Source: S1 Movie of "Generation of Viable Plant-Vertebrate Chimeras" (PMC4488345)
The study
The authors inject a green, single-celled, photosynthetic microalga, Chlamydomonas reinhardtii (cell-wall-deficient strain UVM4, cells about 10 µm across), into the yolk of zebrafish eggs and study how alga and fish interact and whether both stay viable.

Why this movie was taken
It is part of the basic tracking of algae in the first stages after injection. One living zebrafish embryo, injected in the yolk at about the one-cell stage, is filmed on an inverted fluorescence microscope with a cooled CCD camera. The single panel is greyscale. Algae are the white, round structures; they can be imaged unlabelled through chlorophyll autofluorescence. The fish strain is not stated for this movie (probably wild-type AB). The printed clock runs from 0 to 59 min over 120 frames, so about 30 s per frame (the methods say 2 min). The time between injection and 0 min is not stated. No scale bar is visible in the frames seen.

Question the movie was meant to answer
Where are the injected algae in the early embryo, and does their position change over time?

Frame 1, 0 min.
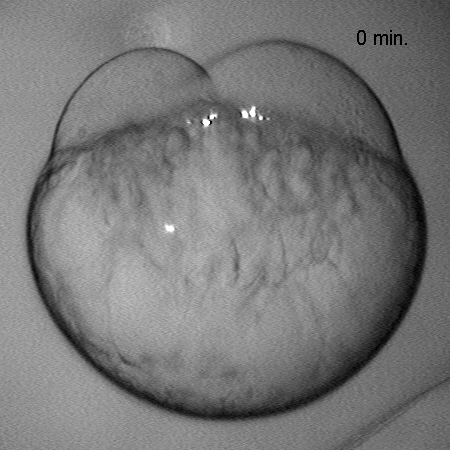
This zebrafish embryo is in early cleavage, its cytoplasm partitioned into blastomeres at the animal pole above a single large yolk mass. Two rounded domes separated by a deep furrow fit the two-cell stage, though blastomeres hidden behind could mean four. Cleavage is meroblastic: in normal embryos furrows cut the blastodisc roughly every 15 min at 28 °C but leave the yolk undivided, so early blastomeres stay open to it at their bases. Meanwhile, yolk-free cytoplasm streams animalward between yolk globules, driven by actomyosin contraction and flow. The mottled, vertically streaked upper yolk probably contains such channels, but one frame cannot show flow.

The injected Chlamydomonas act as foreign, cell-sized passengers, located by their chlorophyll. Most visible algae already sit in two small groups at the yolk–blastomere boundary, flanking the furrow base, while one alga or tight clump lies deeper in the yolk. Those near the boundary may have been carried up by streaming or deposited there by injection; their depth along the line of sight is unknown. The movie tests whether algae stay put, ride the cytoplasm into the blastomeres or swim, and whether cleavage proceeds around them. The smooth, intact blastomeres and yolk show no obvious damage so far.

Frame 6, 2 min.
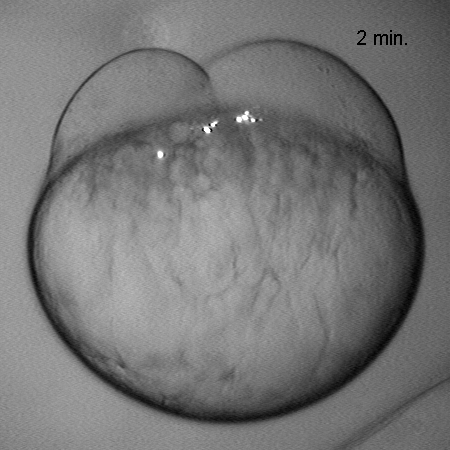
The embryo's yolk cytoplasm is probably streaming toward the animal pole along narrow paths and carrying the deeper alga with it. That alga, or tight clump, rises almost straight toward the blastomeres beside a vertical yolk streak, speeding up to about 2 µm/s and then nearly halting in the mottled zone just beneath them. If the yolk is about 0.7 mm wide, it covers roughly 130 µm, averaging about 0.9 µm/s. The surrounding yolk texture moves at no more than about 0.4 µm/s, so the whole yolk is not flowing. A dimmer particle rises on a parallel path at about 0.9 µm/s, which favours a shared stream. Free-swimming *Chlamydomonas* averages about 100 µm/s (PMC10972011), so swimming is unlikely, although crowded yolk could slow a swimmer. Buoyancy acts along the line of sight on an inverted microscope, so it cannot easily drive this.

The algae flanking the furrow do not enter the blastomeres; they shift slightly vegetally with the yolk boundary. The blastomere margins also move vegetally while their domes stay nearly as high, consistent with incoming cytoplasm enlarging the blastodisc, although contraction or slight embryo rotation could contribute. No new furrow is visible yet.

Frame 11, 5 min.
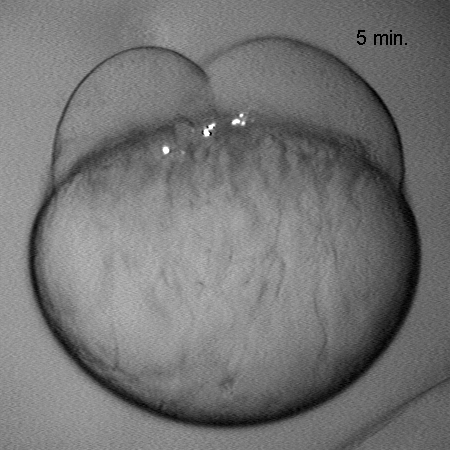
The yolk cytoplasm is probably still moving under the blastomeres, but the visible algae now creep rather than stream. The lone alga drifts about 11 µm up and toward the furrow in 2.5 min, or under 0.1 µm/s, about a tenth of its earlier average. The dimmer particle that was following a parallel path stops beside it, at the same level, by about 4 min. Two particles halting at one depth suggest that a stream ends or spreads out beneath the blastomeres. The group across the furrow shifts the opposite way and tightens, while the nearer group barely moves. This convergence argues against simple drift of the embryo and suggests local flow or contraction toward the furrow base, although rotation could contribute if the algae lie at different depths.

The blastodisc keeps enlarging slightly: the domes rise a little while the waist between blastomeres and yolk moves vegetally and sharpens. Incoming cytoplasm, perhaps helped by actomyosin tension at the margin, could explain this. The rounded globules and many mid-yolk streaks fade or rearrange, so yolk is still reorganising. No alga clearly enters a blastomere, and no new furrow appears.

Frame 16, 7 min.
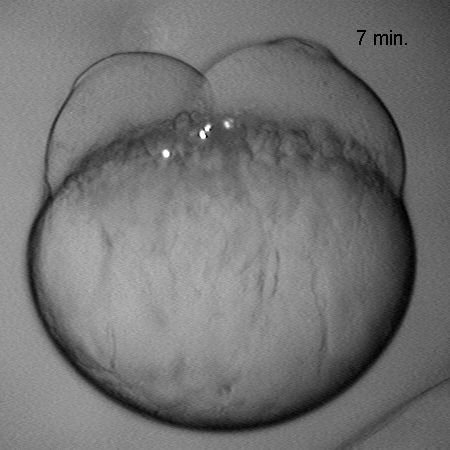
The blastomeres are probably starting their next cleavage. They stop swelling and change shape: the domes flatten slightly and spread sideways, then the larger one develops a ridge and shallow dip on its outer shoulder, followed about 30 s later by a kink in its neighbour. Actomyosin tension at new furrows, with neighbouring cortex relaxing, would explain this better than passive cytoplasmic filling. The ridge's doubled outline suggests a furrow tilted to the view, but no partition is visible, so cortical contraction alone remains possible.

Beneath them, rounded yolk globules emerge along the blastomere boundary, first under the larger blastomere and then more widely. Yolk-free cytoplasm is probably draining from between them or being redistributed as the cells reshape.

Allowing for a small shift of the whole embryo, the lone alga and the nearer group barely move. The far group slides about 17 µm toward the furrow base (again roughly 0.1 µm/s) and condenses to one main spot, through clumping or some algae leaving focus. This supports local inward flow; none clearly enters a blastomere.

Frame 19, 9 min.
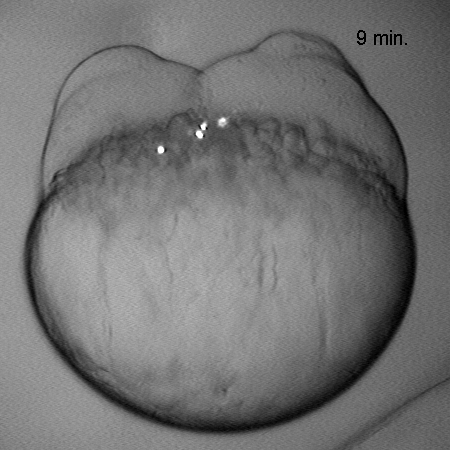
Both blastomeres are probably cleaving, which strengthens the earlier reading of new furrows over cortical contraction alone. In the larger cell, the ridge grows into a distinct rounded lobe. The smaller cell then lifts its dome and develops a dip on the slope facing its neighbour, while a second contour arches below its outer edge. These paired outlines fit daughters overlapping nearly front to back, as expected if a second furrow crosses the first and makes four cells. The new partitions are not seen edge-on, so completion and exact cell number remain uncertain.

The blastomere margins bulge outward and smooth the waist as yolk globules become clearer beneath the smaller cell, so cell reshaping and yolk redistribution continue together.

The algae remain at the yolk boundary. Most of their roughly 10 µm sideways shift is shared with the original furrow, suggesting they travel with the base of the reshaping blastodisc, or that the embryo rolls slightly. This interval gives little new support for inward flow. No alga clearly enters a cell, and none visibly blocks cleavage.

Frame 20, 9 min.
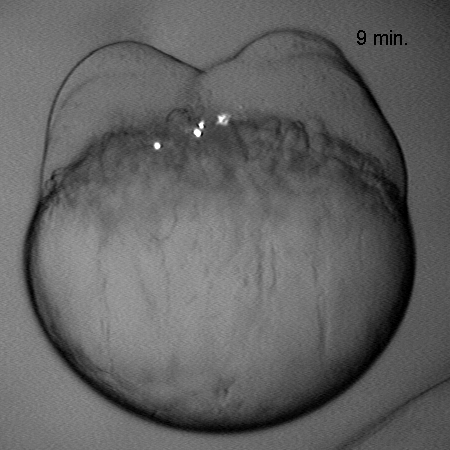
The new daughter cells are probably rounding up as the second cleavage continues. Over roughly 30 s, the smaller blastomere's dome rises about 8 µm and its dip smooths into a steeper slope, while the larger cell's lobe broadens and loses its sharp notch. The inner contours persist under both domes, still fitting daughters overlapping front to back, but the notches' disappearance suggests that they were transient bends in the cortex, not partitions themselves. Changing cortical tension is the likely cause.

The yolk surface near the original furrow is pulled or pushed slightly animalward: a rounded globule bulges up there, and the algae rise by about 2–7 µm although the furrow's notch stays almost still. The lone alga also slips sideways, away from the furrow, so the earlier inward convergence has paused or reversed locally. The far group changes from a compact spot to an irregular cluster, probably several algae loosening, turning or coming into focus; the lighting drops abruptly between these two frames, so a refocus at that moment cannot be excluded. None clearly enters a blastomere.

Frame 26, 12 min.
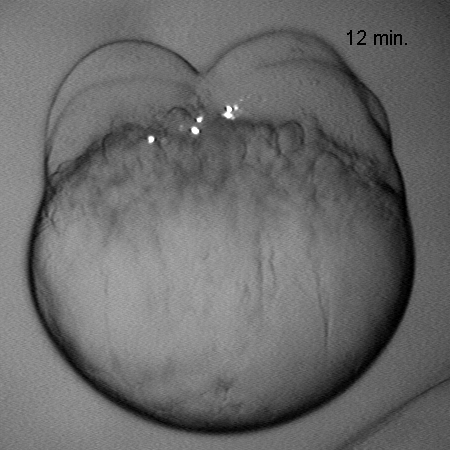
The second cleavage is probably nearing completion, with four daughters rounding up as cortical tension rises and new membrane separates them. Their sloping inner faces become convex, making the original furrow a sharp V, and the blastomere margins draw inward. The inner contours strengthen and separate further from the domes, and a lens-shaped gap opens on the larger side's outer shoulder. This supports front-to-back daughters, although the partitions still cannot be seen edge-on.

Below, more rounded globules stand out and the mottled zone spreads vegetally, probably as yolk and cytoplasm redistribute during rounding.

The algae now move animalward and apart: the lone alga and the far cluster each travel about 15–20 µm (roughly 0.1 µm/s), away from the furrow in opposite directions, while the nearer pair moves less. The reversal of the earlier convergence suggests that local flow changes with cleavage, though embryo rolling could contribute. The far cluster and its trailing specks now overlap the larger side's basal cytoplasm, but entry cannot be confirmed in projection.

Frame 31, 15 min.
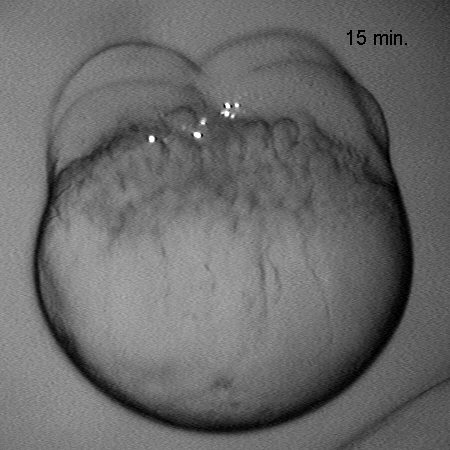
The embryo seems to be in the quiet stretch between cleavages. The four presumed daughters keep their inner contours and gain no new furrow, while their domes sink only a few µm. Beneath them the yolk is still reorganising: the lower edge of the mottled zone moves about 15–20 µm vegetally below the furrow and on the cluster's side, while it does not deepen on the lone alga's side, as some vertical streaks fade. Cytoplasm gathering between yolk globules over a growing depth would explain this, as would globules being displaced downward. The yolk flank beside the lone alga draws in about 10 µm while the opposite flank barely moves, probably through slight rolling or cortical contraction.

The algae stop moving apart as groups: the lone alga stays put, and the nearer pair sinks 5–9 µm. The far cluster gradually opens into four or five spots of about single-cell size, so it was probably a loose group of algae, separated by local flow or turned into a clearer view. It still overlaps basal cytoplasm, but entry into a cell remains unproven. Such small, slow shifts give no sign of swimming.

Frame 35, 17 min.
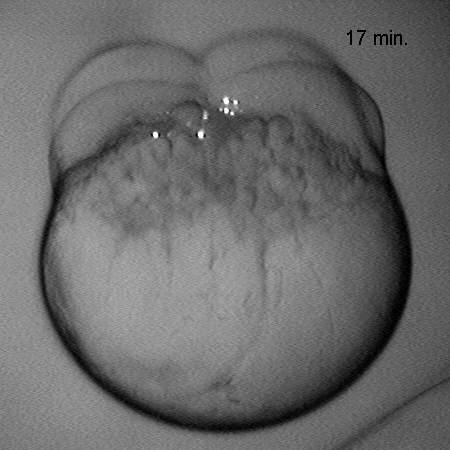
The yolk cytoplasm appears to be organising into a longer channel while the blastomeres stay between cleavages. A faint curved streak comes to link the mottled zone with the dark patch near the vegetal pole, while shorter streaks lengthen below the blastodisc. In other zebrafish work, axial streamers carry yolk cytoplasm animalward (PMC11302925); nothing here marks direction, so flow is a guess.

The waist draws in by roughly 10–25 µm, more on the lone alga's side, through actomyosin contraction at the margin, slight rolling or both. Between the domes, the furrow's V becomes shallower and the inner contours reach closer to it, as expected if cortical tension eases and daughters flatten together. No new furrow appears.

The algae near the contracting flank shift about 5–11 µm toward the furrow, while the far cluster rises about 10 µm almost intact. This looks like passive carriage. Anything still inside the yolk must project within its outline, and the cluster's spots now all lie just above it, so the cluster has probably left the yolk mass for the blastoderm. Whether it sits in a blastomere, still open to the yolk at its base, or in a cleft between cells is unresolved.

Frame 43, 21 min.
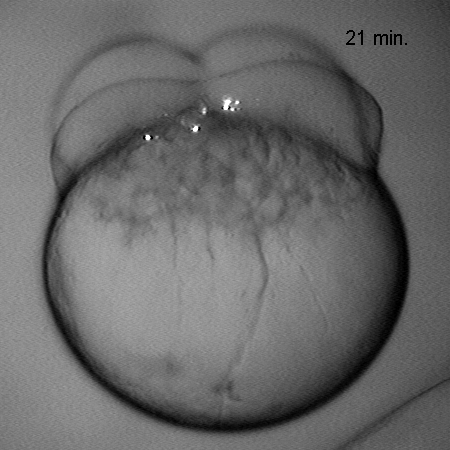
The yolk cytoplasm is now organised into a long, probably axial channel. The faint curved streak strengthens into a continuous, kinked line from the mottled zone through the vegetal dark patch almost to the vegetal pole, while side streaks sharpen. This strengthens the streamer interpretation, although slight turning into focus could help and flow direction remains unseen.

The margin keeps tightening: the waist narrows by about 20 µm per side, the domes rise several µm, and the blastomeres' lower edges tuck inward. The yolk's animal surface changes from scalloped globules to a smooth arch. Actomyosin tension could drive this, perhaps before the third cleavage, though no furrow appears. The inner contours now meet below the furrow, further supporting four front-to-back daughters.

The algae reverse again: the lone alga moves about 15 µm away from the furrow, mostly around 18–19 min, its neighbour moves outward and rises, and the far cluster compacts. Passive carriage on the reshaping yolk surface fits; none demonstrably enters a cell.

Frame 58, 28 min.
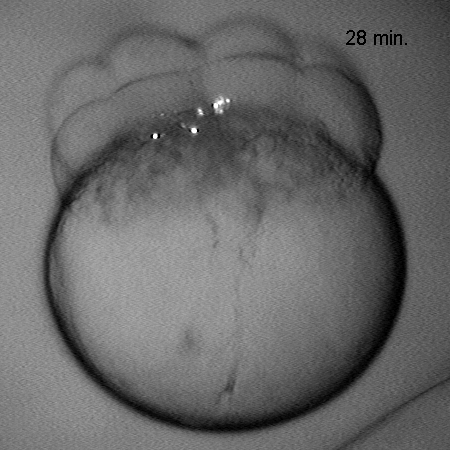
The embryo is entering its third cleavage. After a quiet spell, all four contours acquire matching notches about halfway along within roughly a minute (27–28 min), while the domes beside the old furrow rise. This settles the front-to-back layout and fits four cells becoming eight in two rows of four, with new furrows parallel to the first, as in normal zebrafish; full separation is not yet shown. About 20 min separates the second and third furrows, slower than the usual 15 min, perhaps because the embryo is below 28 °C.

In the yolk, a dark patch climbs steadily by about 45 µm (0.1 µm/s) and drifts about 30 µm sideways, while the patch at the vegetal pole stays put. This suggests animalward flow, although rolling could add to it. The long channel thins sharply from about 23 min and breaks up as side streaks fade and the mottled zone becomes diffuse.

The algae outside the middle pair converge by about 30 µm and first sink slightly, then rise as the furrows form. A similar convergence preceded the second cleavage, which suggests cycle-linked flow carries them. Whether any alga lies inside a cell remains unproven, and cleavage proceeds normally around them.

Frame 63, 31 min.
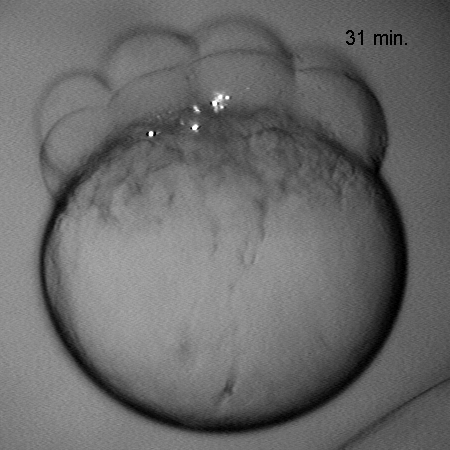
The third cleavage is now probably dividing all four cells, making eight in two rows of four. The notches deepen into furrows while the outer daughters round up and swing outward, by about 25 µm on the lone alga's side and 10 µm on the other, and the inner pairs draw closer. Constriction at the furrows with rising cortical tension elsewhere would do this. Between inner and outer cells on the far side, an edge now runs from the notch toward the yolk, likely a new partition seen nearly edge-on, although basal separation remains unproven.

Below, the diffuse mottled zone resolves into globules and branching seams, as it did in the second cleavage, so cytoplasm is probably being redistributed between globules again. The deep dark patch stops climbing and sinks about 10 µm, so the animalward flow has paused locally.

The algae barely move: convergence ends, the lone alga parts from its neighbour by about 10 µm, and all rise roughly 5 µm. A dim speck that has accompanied the cluster since the second cleavage sharpens over a blastomere; it is smaller than a whole alga, and its identity and depth are uncertain.

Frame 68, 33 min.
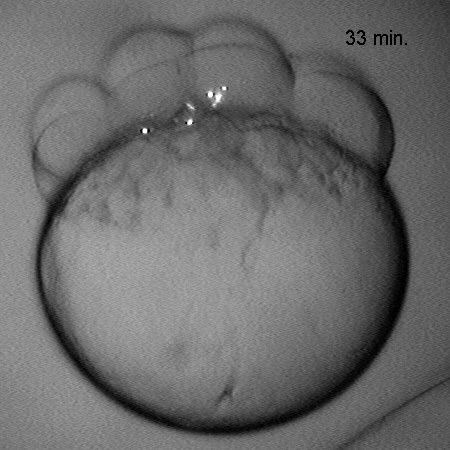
The blastoderm is spreading as the third cleavage matures. Over about 2.5 min the outer daughters on both sides swing a further 13–18 µm away from the old furrow, and the margin widens with them. The yolk beneath also broadens by about 11 µm, so relaxing marginal tension probably contributes along with cell rounding. The inner domes level out and the front cells' contours weaken. Basal closure of the new cells remains unproven.

In the yolk, rounded globules emerge beneath the blastomeres while the hooked streak and remaining axial line fade. The deep patch sinks only a few µm more, so animalward flow there has not resumed.

The algae drift together, roughly 10 µm sideways and 6–15 µm animalward, at about 0.1 µm/s. Passive carriage with the spreading yolk surface fits best. The cluster loosens and its centre rises about 15 µm above the yolk outline, so it is no longer in the yolk mass and overlaps an inner blastomere more fully. The dim speck moves with it, so it is a real particle, perhaps an out-of-focus alga or fragment. Whether the cluster lies inside that cell, in a cleft or on the near or far surface cannot be told from this view.

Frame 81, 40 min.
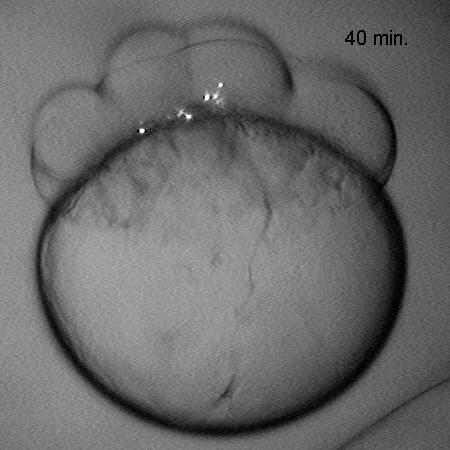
The embryo is between the third and fourth cleavages, and its cortex is probably tightening again. No new furrow appears. Instead, inner neighbours flatten together: their cleft shallows and the two front contours join into a nearly continuous arc. Most of the yolk change comes late, around 38–40 min, when the scalloped animal surface smooths into an arch and side streaks sharpen. The surface was also smooth at about 21 min, which hints at a cell-cycle rhythm, probably through actomyosin contraction. The axial channel is only partly restored: it is traceable as a kinked line but much fainter and more broken than at 21 min, so it does not yet follow the same rhythm.

The deep patch climbs roughly 20 µm, so the animalward flow that had paused resumes. A smaller mid-yolk patch sinks by about 30 µm, hinting at counterflow, although slow rotation or different depths could contribute.

The algae mostly hold position. As the surface smooths, the middle pair draws together and the cluster shifts under 10 µm, again consistent with passive carriage. From about 35 min one member of the cluster blurs into a fine haze while its neighbours stay sharp, through lost focus or possibly damage. The cluster stays above the yolk outline; entry into a cell remains unproven.

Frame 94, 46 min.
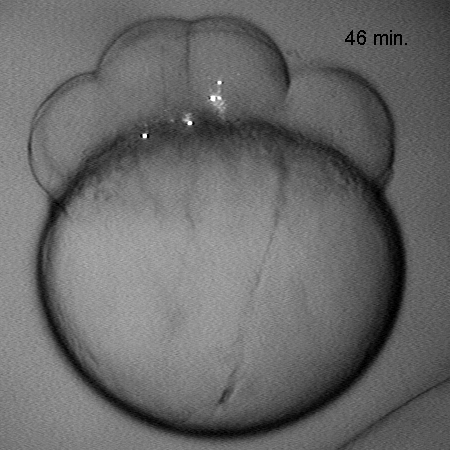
The embryo probably spends this interval delivering yolk cytoplasm to the blastoderm as the fourth cleavage approaches. The kinked axial channel straightens into one long line from near the vegetal pole to the blastomeres. From about 43 min the mid-yolk patch stretches into a second streak and moves roughly 60–70 µm animalward, so the counterflow hinted at earlier did not last. The deep patch climbs about 40 µm. Meanwhile the mottled zone retracts and the band under the cells thickens, as expected if cytoplasm collects there.

The inner blastomeres press together: a partition along the first furrow sharpens by 44 min and runs almost to the yolk. Late on, the front-row contour rises close to the dome outline and the outer cleft on the lone alga's side shallows, through flattening of neighbours or slight rolling. No fourth furrow is clear, though front-to-back furrows would be hard to see.

The lone alga and its neighbour sink about 10 µm with the yolk boundary, but the cluster stretches into a column about 60 µm tall, its top alga rising slightly. Its centre reaches about 30 µm above the yolk outline, within an inner blastomere's outline and clear of the first partition. Its lower part is a spreading haze. Whether it lies inside the cell remains unproven.

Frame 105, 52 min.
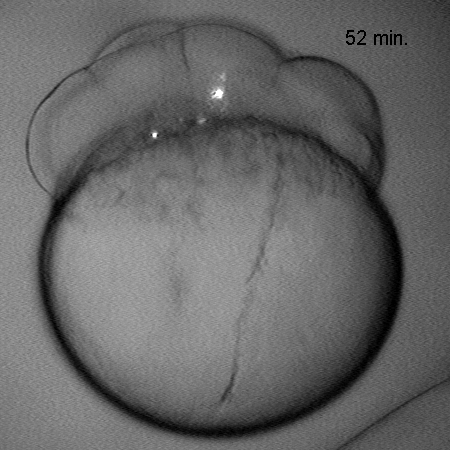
The embryo is probably entering its fourth cleavage, about 20 min after the third. In the normal zebrafish pattern, these furrows run parallel to the second, splitting cells front to back in this view. From 48 min, a notch and inner contour appear low on the outer cell on the cluster's side and widen into a lens, as overlapping daughters would look. That cell also rises and draws inward by about 20 µm, its cleft shallows, and the front contour separates from the dome behind. Slight rolling could contribute, so sixteen cells are not established.

The mottled zone deepens again with globules and vertical seams, as in the previous two cleavages. The axial channel, though, becomes unbroken and as strong as at 21 min, peaking around 50–53 min as cleavage begins. The deep patch climbs about another 50 µm into mid-yolk, at roughly 0.15 µm/s, while the dark patch at the vegetal pole barely moves, so animalward transport inside the yolk is now well supported.

The lone alga and its neighbour move about 18–23 µm toward the cluster. The cluster peaks about 50 µm above the yolk outline near 50 min, then starts to sink. Its sharp cells merge into haze and the neighbour fades while the lone alga stays bright, which suggests they leave focus as the blastoderm turns. Entry into a cell remains unproven.

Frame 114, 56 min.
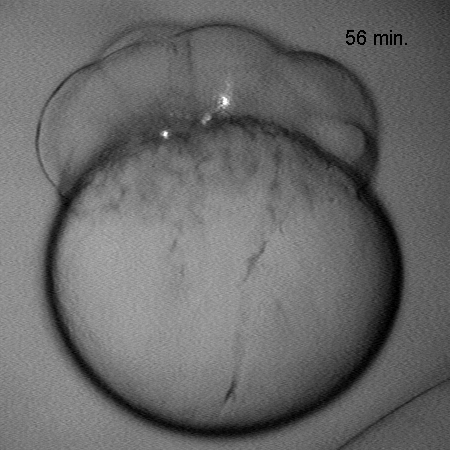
The embryo is probably completing its fourth cleavage. The lens on the outer cell nearest the cluster opens into a broad, rounded inner contour, strengthening the reading of overlapping front-to-back daughters. A shallow dip reappears between the front inner cells, and their partition shifts. The other outer cell shows no equally clear split, so sixteen cells remain unproven. The margin draws in by about 15–20 µm on the lone alga's side but only about 5–10 µm on the other, so rolling probably adds to any actomyosin contraction.

In the yolk, globules and branching seams sharpen. The axial channel weakens from about 54 min, mostly in its lower half, and a kink forms in its upper part. The deep patch, now in mid-yolk, thins into fragments and moves about 30 µm farther animalward, consistent with cytoplasm being drawn upward, although fading or focus could contribute.

The lone alga moves about 20 µm toward the cluster, its neighbour about 10 µm. The cluster moves about 12 µm the same way and sinks roughly 15 µm toward the yolk, so much of this is a shared shift rather than convergence. Its centre stays some 25–30 µm above the yolk outline, in the blastoderm. Passive carriage still fits; entry into a cell remains unproven.

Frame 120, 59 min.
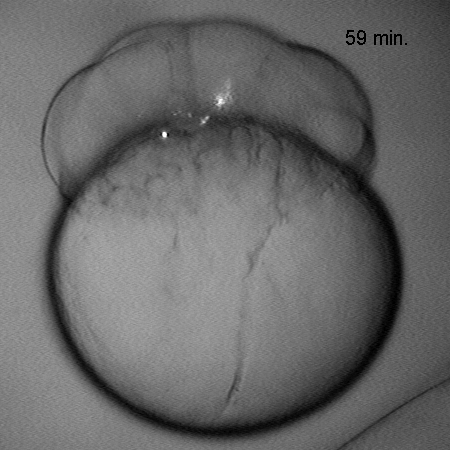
The embryo is probably settling after its fourth cleavage, with cortical tension pressing the blastomeres together again. The margin draws in by another 7–12 µm per side, the central domes rise several µm, and the clefts shallow. Paired lines sharpen between the inner cells, and a faint edge emerges beside the outer cell near the cluster, probably partitions turning into view. The rounded inner contour there persists, but sixteen cells remain unproven.

The yolk's axial channel recovers slightly as a long, kinked line after weakening at 56 min, but stays fainter than at 50–53 min. Its two strongest periods, around 21 and 52 min, are about 30 min apart, so it does not simply repeat with each cleavage. The mottled zone persists. Remnants of the deep patch linger faintly in mid-yolk, so net flow is now unclear.

The lone alga and its neighbour barely move, so convergence stops, while the cluster shifts back by nearly 10 µm and loosens. Dim specks sharpen between them, perhaps algae coming into focus. Overall, most algae stay near the yolk–blastoderm boundary, while the cluster sits above the yolk outline in the blastoderm. They shift mostly as passive passengers; entry into a cell remains unproven, and cleavage continues without visible damage.

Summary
The embryo cleaves its animal-pole cytoplasm while leaving the yolk undivided, and yolk cytoplasm probably moves up to feed the growing cells. It begins at about two cells. A second cleavage (about 7–12 min) probably makes four, and a third (27–33 min) probably makes eight in two rows. A fourth (about 48–56 min) is likely, but sixteen cells are not established.

Between cleavages the blastomeres press together, and the yolk surface smooths at about 21–25 and 39–45 min, perhaps through cycles of actomyosin tension. A long yolk channel is strongest at about 20–22 and 50–53 min. One dark patch climbs about 175 µm through the yolk between 20 and 57 min, with a short reversal around the third cleavage, while a patch at the vegetal pole hardly moves. This supports animalward flow.

The algae behave as passengers. The lone deep alga rises roughly 130 µm in the first 2.5 min (assuming a 0.7 mm yolk), through yolk that itself moves little, and a dimmer particle follows a parallel path. It stops just under the blastomeres. From then on, the algae shift only slowly, converging and separating as the embryo reshapes. Cleavage continues around them without visible damage.

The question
The movie answers this in part. The algae gather at or near the yolk–blastoderm boundary, close to the first furrow, and their position does change. The clearest evidence is the lone alga, deep in the yolk at 0 min and just below the blastomeres by 2 min, where it remains at 9 min. It then stays at the boundary to the end.

The cluster goes further. At the boundary early on, it lies just above the yolk outline by 17–20 min, returns to the boundary around 24–28 min, and rises again to about 50 µm above the outline near 50 min before sinking partway. Anything inside the yolk must project within its outline, so the cluster is probably in the blastoderm. Whether it is inside a blastomere, in a cleft or on the embryo's near or far surface is unresolved. Passive carriage fits the speeds best but is not proven. Nor does the movie show where injection first placed the algae.

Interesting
1. The yolk surface smooths twice, about 18 min apart, close to the 20 min between cleavages, but the channel's two strongest periods are about 30 min apart. Surface tension may follow the cell cycle while the channel does not, or the channel may pass in and out of focus. My confidence in a surface rhythm is low to moderate, and in a channel rhythm low. Tracking inert beads while blocking the cycle or myosin would test it. In published work, cytoplasmic patches persisted in the yolk at the 4- and 8-cell stages in segregation mutants but not wild type (PMC11302925); uninjected siblings would show whether the dark patches here are normal.

2. The algae converge before or around the second, third and probable fourth cleavages. Flow toward the furrow base could gather them, though rolling could mimic this and late movements are partly a shared shift. My confidence is low to moderate. Co-injecting beads and dead algae, imaged in three dimensions, would separate passive transport from algal behaviour.

3. Part of the cluster turns hazy from about 35 min, and the rest blurs at about 47–50 min as a neighbouring alga also fades, while the lone alga stays bright. Focus is the likeliest reason, but algal lysis or break-up is possible in this wall-deficient strain. My confidence in damage is low. Confocal chlorophyll stacks, a viability dye and recovering algae for culture would test it.

